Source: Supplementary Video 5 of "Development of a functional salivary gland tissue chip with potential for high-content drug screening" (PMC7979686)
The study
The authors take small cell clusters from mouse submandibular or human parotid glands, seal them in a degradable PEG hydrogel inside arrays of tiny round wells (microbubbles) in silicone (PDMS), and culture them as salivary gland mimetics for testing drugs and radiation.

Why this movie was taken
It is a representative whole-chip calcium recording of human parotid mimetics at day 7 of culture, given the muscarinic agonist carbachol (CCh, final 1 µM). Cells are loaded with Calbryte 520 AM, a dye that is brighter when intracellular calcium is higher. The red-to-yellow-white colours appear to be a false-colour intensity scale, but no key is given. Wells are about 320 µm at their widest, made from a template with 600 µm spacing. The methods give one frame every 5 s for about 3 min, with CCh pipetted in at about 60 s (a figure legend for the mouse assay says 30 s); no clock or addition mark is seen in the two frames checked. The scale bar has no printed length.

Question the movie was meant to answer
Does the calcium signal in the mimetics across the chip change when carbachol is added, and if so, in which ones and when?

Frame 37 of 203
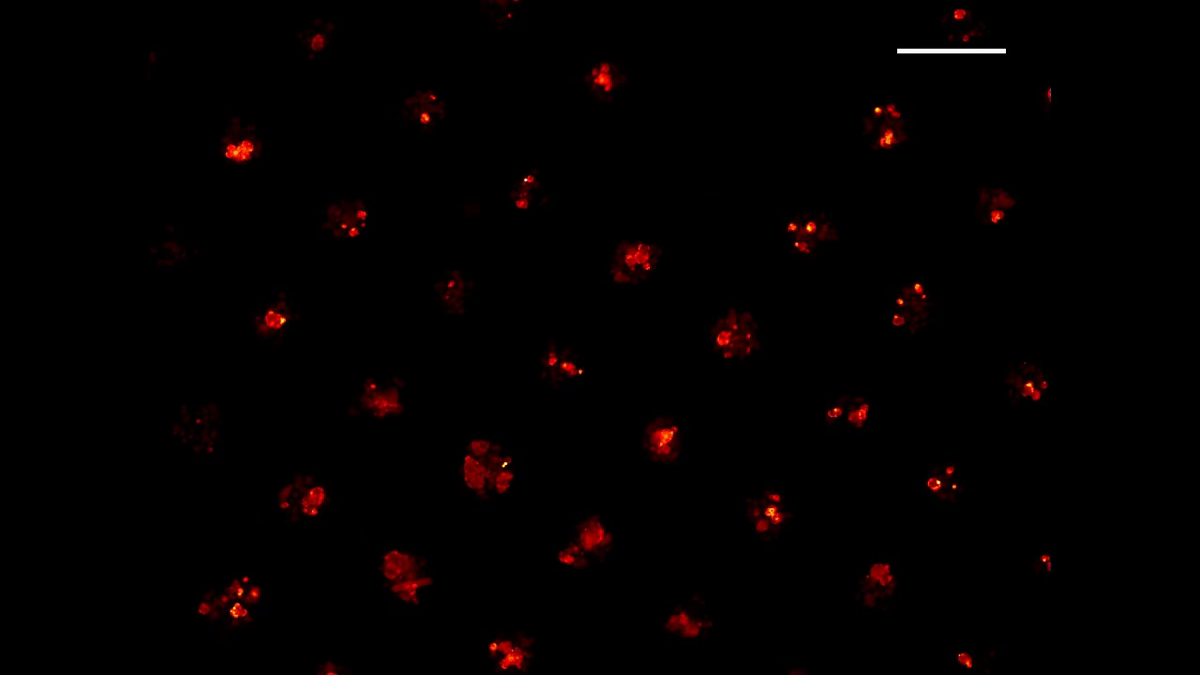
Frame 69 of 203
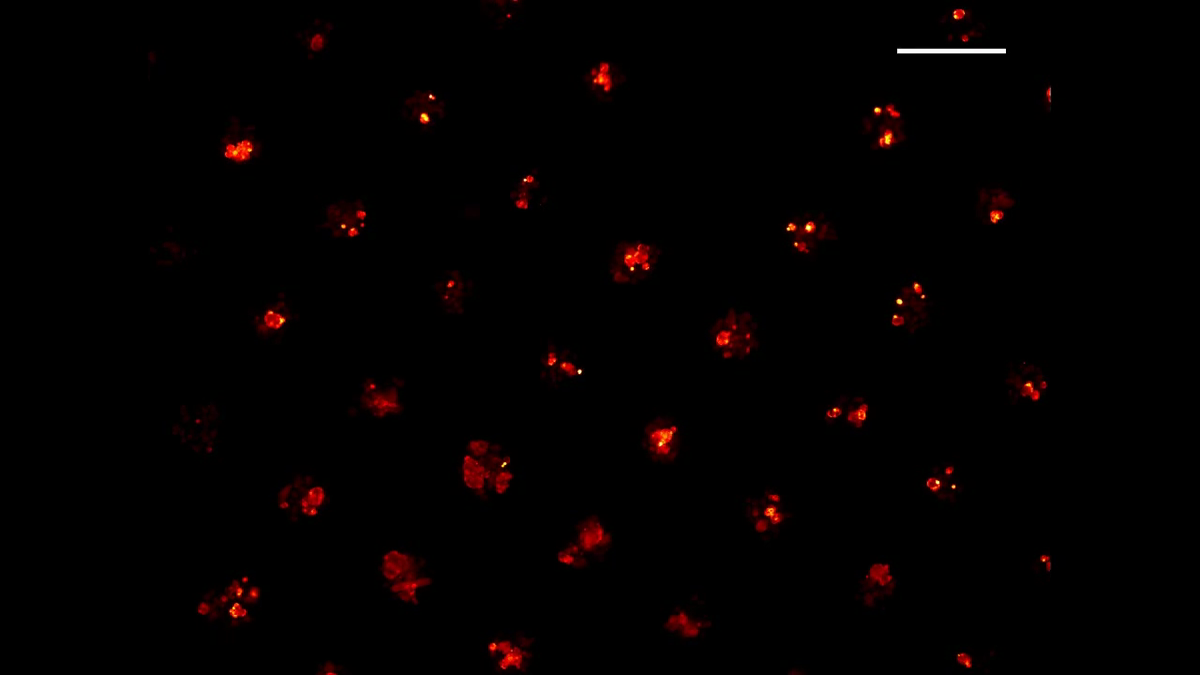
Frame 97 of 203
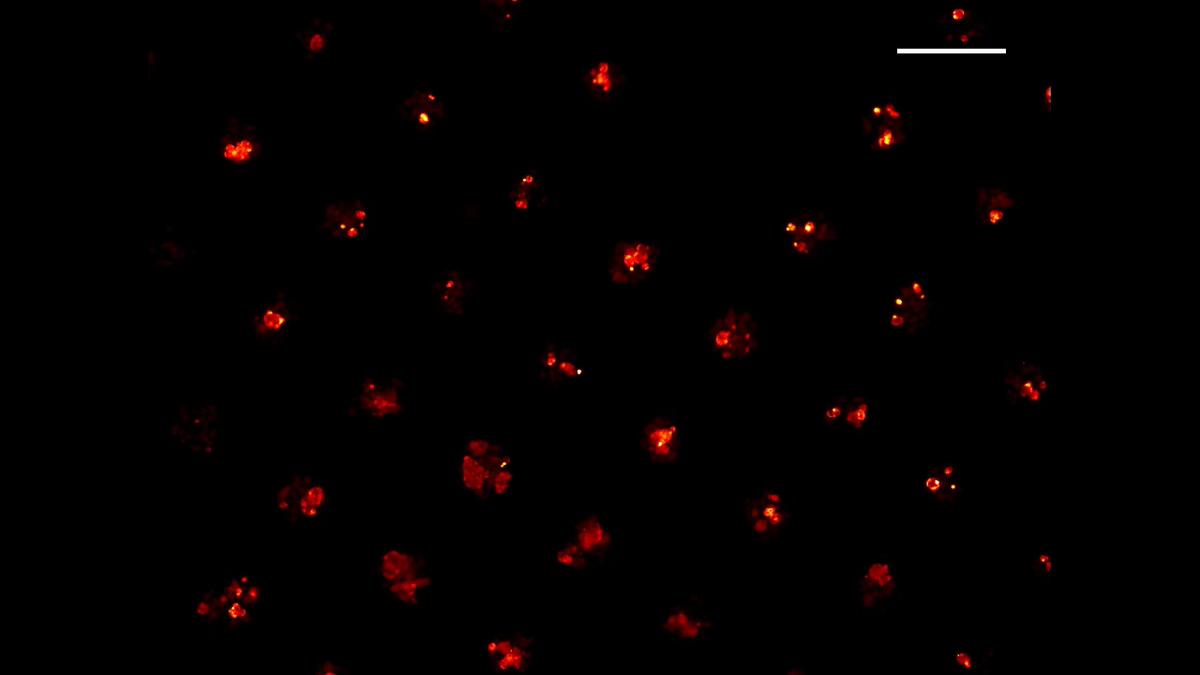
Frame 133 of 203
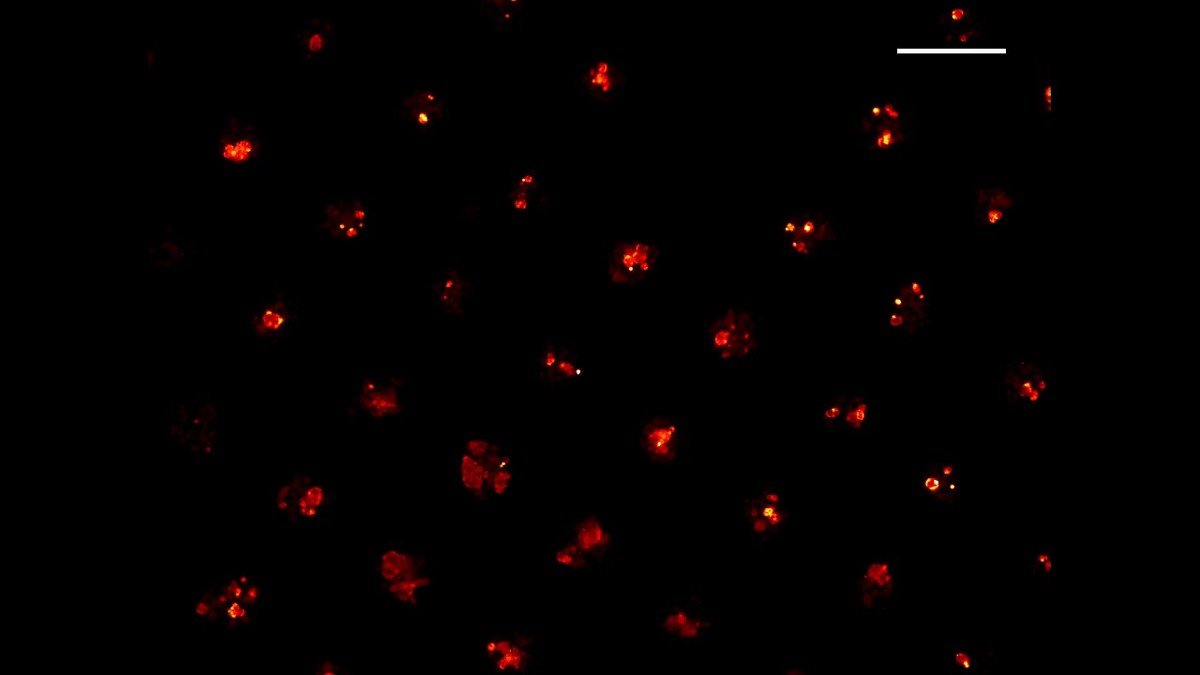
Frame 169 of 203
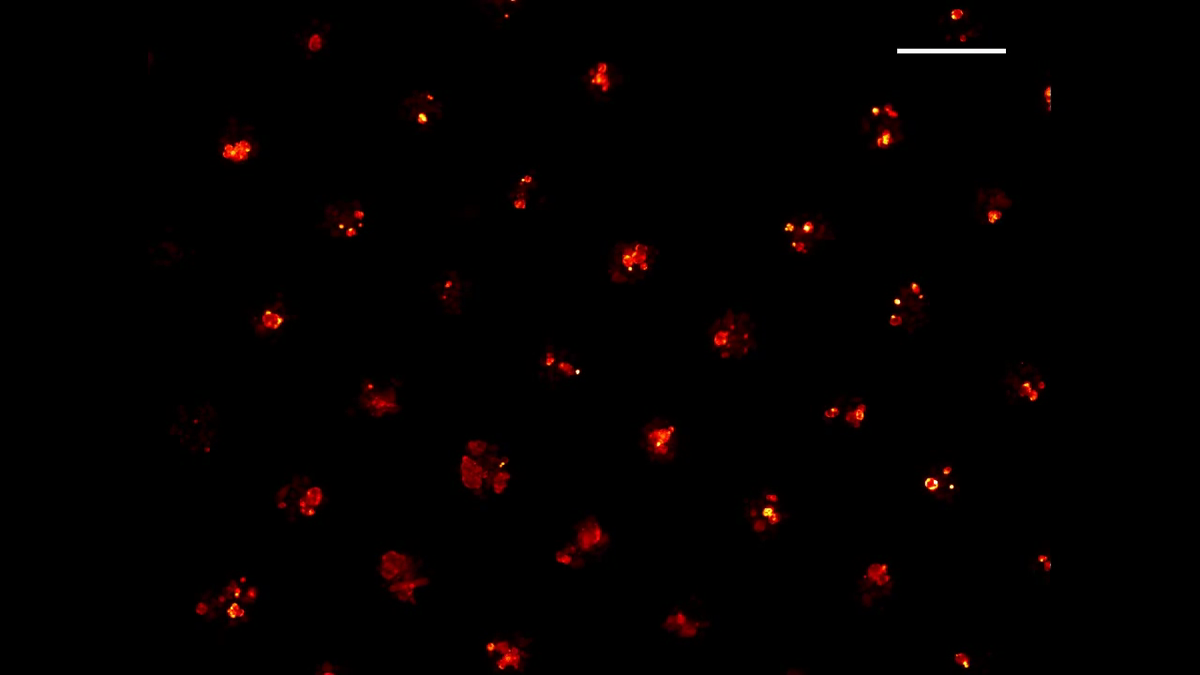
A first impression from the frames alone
Response timing looks like two zones rather than one smooth gradient. Seen: units in the upper right and centre step up near frame 45 and the upper left follows within about 15 frames. By the notes, median onset is about frames 47-50 in the upper two-thirds and about 90-125 in the lower third. At 5 s per distinct image that delay is roughly 1-2 minutes over one to two millimetres. Known: a small molecule diffusing in still water needs much longer than this to cross such a distance, so diffusion through the bath alone cannot carry the front. Inference: pipetting flow probably delivered carbachol quickly to most of the chip, while a poorly stirred zone filled late. Deeper gel cover or wells with less responsive cells could also give a late zone. If delivery is the cause, a whole-chip readout at one fixed time would misclassify wells as non-responders, which matters for drug testing.

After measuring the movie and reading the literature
Bottom of chip responds a minute late
When a drug was pipetted onto one chip of human salivary mini-tissues, 20 of 21 wells in the upper part of the view brightened within about 25 seconds, but 8 of 12 wells along the bottom began one to two and a half minutes later, most simply because the drug reached that side late, though this was not tested directly.

The cause of this delay was not tested: no tracer, no known pipette position, no second dosing side. The only comparable movie, the mouse chip, does not repeat it: all 33 measurable wells start within 20 s. What follows concerns 33 wells on one human chip.

The delay itself is real. The file holds about 51 images, and the whole field bleaches until frame 48, about 57 s, when the signal turns up, matching the stated addition at about 60 s. With drift corrected and no bleaching model, 20 of 21 upper wells start by image 16, with a median at frame 49. Of 12 lower wells, 2 start by image 16, 1 at image 18, 8 at images 23-40 and 1 not at all; the median is near frame 107, some 70 s later. Onset follows height in the field (rho 0.74, permutation p=0.0002), and no single well drives this.

A step fits better than a plane or hinge at five of five thresholds, so the first reader's 'two zones' is fair as a first description. It is incomplete. The lower wells nearest the boundary are almost prompt, the fitted line moves with threshold, and onset also runs from right to left, both in the upper zone (rho -0.59) and among the nine lowest wells (rho -0.79).

Late drug arrival is my preferred cause, at about 65%. It accounts for order by position in separate wells, for the right-to-left trend, and for lower wells that do eventually respond. The Methods describe hand pipetting and no mixing step. Tissue differences, or thicker gel on one side, remain possible.

Two measurements narrow the story. Beyond the fitted fronts onset is not ordered by distance, so a simple diffusing edge is not supported. And slow rises occur in 5 of 18 upper wells as well, so rise speed does not identify delivery.

The warning about false non-responders is also narrower than first thought. Uncorrected, a t-test like the paper's passes 14 of 21 upper and 1 of 12 lower wells; with bleaching corrected, 6 of 12 to 12 of 12 lower wells pass, depending on the reference. An early fixed readout would miss late wells; a full recording with bleaching handled may not.

The source figures show single traces and pooled percentages, and I found no timing by position in its text or supplements. The nearest opened paper reads latency as a culture result.

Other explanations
1. Tissue differences by position: about 15%. For: late wells at lower left give only small rises (5.6-7.4%, 3 wells), one lower and one upper well never respond, and several left wells are weak. Against: position order in 33 wells; three late wells rise 17-20%, like many early ones. Cell identity is not visible.
2. Thicker gel or a tilted chip: about 10%. For: gives a position-ordered delay without flow. Against: would be expected to vary smoothly, and a step beats a plane at 5 of 5 thresholds. Gel depth was not measured.
3. Focus or volume disturbance: under 4%. Sharpness after addition changes x1.09 upper, x1.01 lower; later x1.22 and x1.14, so some slow focus or contrast change exists but no matching delay.
4. Bleaching model, drift or compression: under 3% for the delay. The bleach-free test agrees; keyframes come every 12 frames (15 s), less than the delay.
5. A signal relayed between wells, for example released ATP: under 3%. No evidence for it; wells are 600 um apart.

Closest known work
Nearest opened: PMC9222211, same chip type and calcium assay, with an automated injector and 1 image/s. It reads latency (time to 4 SD above baseline) as a culture result, with little difference at day 7. Same: calcium onset after 1 uM CCh on the chip. Differs: the passages I read give no latency by position and no discussion of delivery; its Fig. S9 was not opened.
PMC7979686 (source, opened): same movie, pooled responders only.
PMC10543286 (opened by keyword): drug screen on this chip; no carbachol timing found.
PMC9586480 (abstract only): plant calcium waves carried by diffusion and bulk flow of a messenger; same principle, other system.
PMC7408473 (abstract only): local chemical stimulation by microfluidic probe.
Uneven arrival of hand-added drug is established bench knowledge. What is left as new is only its size and shape on this one chip.

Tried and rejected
Diffusion from a flow-laid front: an earlier estimate of 350-900 um2/s used 4 of the 7 wells beyond one fitted front. It left out well 28 (1 um2/s) and two wells with no onset, and other fronts give very different values; withdrawn.
Misclassification under the paper's test: mostly sensitive to bleaching correction; narrowed.
Radial-source models: AICc 221-239, not better than a straight step at 210.6; step plus gradient 219.2; a sigmoid equals the step at 210.3. These use a check's bleaching-corrected onsets, whose reference included late wells, so the shape claim rests on a check. At a 10% threshold the step lead is small (214.4 versus 218.8).
Pipette shadow in the mouse movie: a sharp-edged blackout around the scale bar in one distinct image, so not used.
Wells 4 and 30: rises contaminated by drift at the crop edge; excluded.

